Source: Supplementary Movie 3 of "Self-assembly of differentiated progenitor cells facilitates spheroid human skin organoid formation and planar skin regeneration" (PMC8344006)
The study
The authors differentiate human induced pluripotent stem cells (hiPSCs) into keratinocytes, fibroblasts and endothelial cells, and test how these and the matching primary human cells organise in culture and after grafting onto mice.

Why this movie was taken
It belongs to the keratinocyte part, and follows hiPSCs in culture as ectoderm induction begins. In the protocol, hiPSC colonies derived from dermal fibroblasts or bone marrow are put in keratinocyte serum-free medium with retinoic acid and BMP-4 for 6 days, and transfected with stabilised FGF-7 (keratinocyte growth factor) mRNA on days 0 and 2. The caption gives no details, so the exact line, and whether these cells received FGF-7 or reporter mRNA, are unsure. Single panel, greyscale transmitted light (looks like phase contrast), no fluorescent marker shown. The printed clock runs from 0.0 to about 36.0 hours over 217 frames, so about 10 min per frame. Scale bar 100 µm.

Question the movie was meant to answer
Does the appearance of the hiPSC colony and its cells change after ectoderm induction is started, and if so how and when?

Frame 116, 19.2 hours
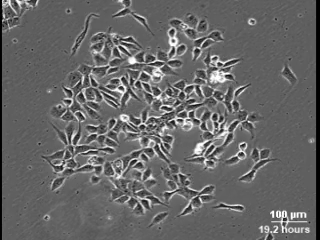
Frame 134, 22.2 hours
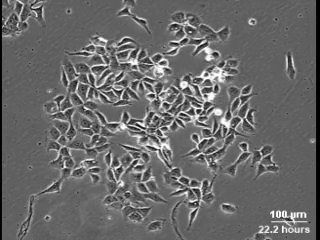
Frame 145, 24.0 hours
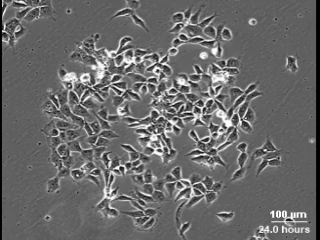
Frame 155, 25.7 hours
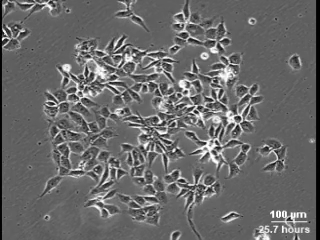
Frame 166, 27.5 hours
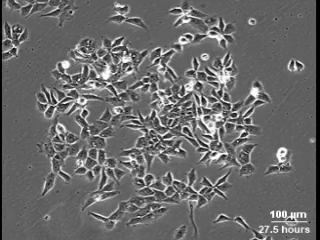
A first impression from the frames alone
Flower-like stars have wide outer bodies and narrow shared ends, and also arise in separately arrived groups. Seen: close-ups at 17.4 h already show several cells around one vertex left of centre, before the 18.5 h onset in the notes. In several stars the broad cell body lies outward and a narrow end meets the vertex. Radial groups also appear in the incoming upper-left group and inside a dense sheet without a free edge. Inference: the repeated shape and spread suggest a cell state reached with time, perhaps junctional constriction at a forming apical point, besides passive tension. No lumen is visible and lifetimes vary, so neural rosette is not shown.

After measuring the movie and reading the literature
Loosened stem-cell colony briefly forms flower-like cell stars
In one film of one human stem-cell colony, groups of five or more cells point at shared spots about twice to three times as often as chance from about 17 to 25 hours, but single stars appear as early as 7 hours, the later excess is weaker, and their cause was not tested.

A compact human iPSC colony loosens into a network of spindly cells in the first hours and later fills in. The first reader saw flower-like stars, cells arranged around a shared point, from 17.4 h, and suggested a time-dependent cell state, perhaps constriction at a forming apical point. That cause needs junction staining, ablation and an uninduced colony; none exists here, so it is untested.

The stars themselves are seen. A left-hand star stays recognisable for about 6.7 h, a wheel sits inside the dense right-hand sheet for about 2.3 h, and one arriving cluster holds a small, edge-cropped radial group. The wheel has eight or nine cells by eye, but ring counts give five to seven arms. The stage is steady. They are not new at 17.4 h: a sharp star is present at 7.2-7.6 h and another near there at about 9-10 h.

Are they more than packing? I counted points where cell ends meet, in one colony. A strict detector missed visible stars and found almost no five-cell stars; a looser one recovered all planted stars. Rotating cells in place already gives most four-cell stars: 261 observed, 208-212 expected. Stars of five or more exceed shuffling: 38 detections versus 14 in frames 105-150 and 49 versus 25 in 150-202; earlier, 28 versus 19 and 15 versus 10 are not significant. A null that avoids overlap agrees for 105-150 (3.83 versus 1.44 per frame) but leaves little later (4.25 versus 3.04). Samples share stars, so p values are optimistic; I did not test the change over time directly, and the rate per cell does not climb steadily.

Outward widening is seen in six of eight hand-picked stars (1.3 to 2.7 fold from 4 to 10 px), the other two being unusable. Any cells sharing a point must widen outward. Over all detections the inner end is narrower in 54% of 5+ star members, against 51% of other cells, though segmentation trims tips. Taper is therefore no evidence for apical constriction. Rounded cells are only slightly more common near stars, 68 versus 58%.

I read the stars as transient rosette-like contacts during re-aggregation, at about even odds; adhesion and contraction are inferred. The other two movies cannot test it.

The paper says only that clones changed into epithelial-like structures; Fig 4 and Fig S6 show no stars. The nearest work opened is neural rosettes after colony spreading (PMC7593581); rosettes also occur in mesenchymal-epithelial transition and around mitosis. Only the keratinocyte-induction setting is left as new, from limited searches.

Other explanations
1. Chance plus density and packing. For: accounts for about 80% of 4+ detections; later 5+ excess over the overlap-minimised null is only 4.25 vs 3.04. Against: 38 vs 14 5+ detections in f105-150. Nulls use rotated cells or ellipses at fixed centroids, not real deformable cells, so packing of wedge-shaped cells is not fully excluded. About 30%.
2. A time-dependent cell state with constriction at a forming apical point (first reader). For: excess is clearest after f105; a radial group also occurs in 1 arriving cluster. Against: star at 7.2-7.6 h, no lumen seen, no general taper (54 vs 51%), and cells sharing a point must widen outward. No marker; change with time not tested directly. About 10%.
3. Mitotic rounding or sister cells tethered at one point. For: rounded cells sit at some vertices (f52, f122-124). Against: a bright round object lay within 8 px in the preceding 2 h for 68% of 75 5+ star detections vs 58% of 6,384 cell detections, untested. About 7%.
4. Phase-contrast halo drawing the spokes. For: bright lines are partly halo. Against: dark cell bodies themselves converge over many frames. About 3%.
Neural rosette proper: not shown.

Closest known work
Nearest opened: PMC7593581: hPSC-derived neural progenitor colonies spread, then form radial rosettes with apical constriction and lumens within about 6 h. Same: spreading precedes radial arrangement in human stem-cell colonies. Differs: neural PAX6+ cells, apical markers, lumens. Left as new: only the setting (RA/BMP-4 keratinocyte induction), short-lived stars without visible lumen, one colony.
PMC10247533 (opened): mouse axial mesoderm rosettes in mesenchymal-epithelial transition, ZO-1 and F-actin at the centre, lumens in fewer than 5% at first. Same: lumen-less radial groups can precede epithelium. Differs: embryo, 3D.
PMC12324399 (opened): transient basal rosettes around mitosis in intestinal organoids. Same: short-lived shared vertices. Differs: intact epithelium.
PMC2500174 (opened): Rho-ROCK-myosin holds ES/hES colonies together, reversible. Same: colony loosening. Differs: inhibitor; no stars in passages read.
PMC4994084 (opened): BMP4+DAPT surface ectoderm from hiPSC, cobblestone within a colony boundary; no rosettes in passages read.
PMC9385691 (opened): RA+BMP4 keratinocyte protocol; none found.
PMC7728446 (opened): dissociated BMP4-treated hESC move and aggregate by 15 h; no stars in passages read.
PMC11500814 (abstract only): vertex model of rosettes.

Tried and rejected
Strict star detector: missed obvious stars, gave 0-2 five-cell stars per frame; replaced by looser settings. Counting 4+ stars: 261 vs 208 and 212 in nulls, mostly packing. Average taper: no difference, weak because masks lose thin tips. Ring analysis: 2 of 8 unusable, stars hand-picked, centre chosen to maximise arms; gives 5-7 arms for the wheel, fewer than by eye. Mitosis link: 68 vs 58%, untested. Drift and splicing excluded. Not done: nucleus-to-vertex distance (not attempted; coarse at about 2.8 um per px), automatic lifetimes, blinded scoring, direct test of change before and after f105, deformable-cell null.

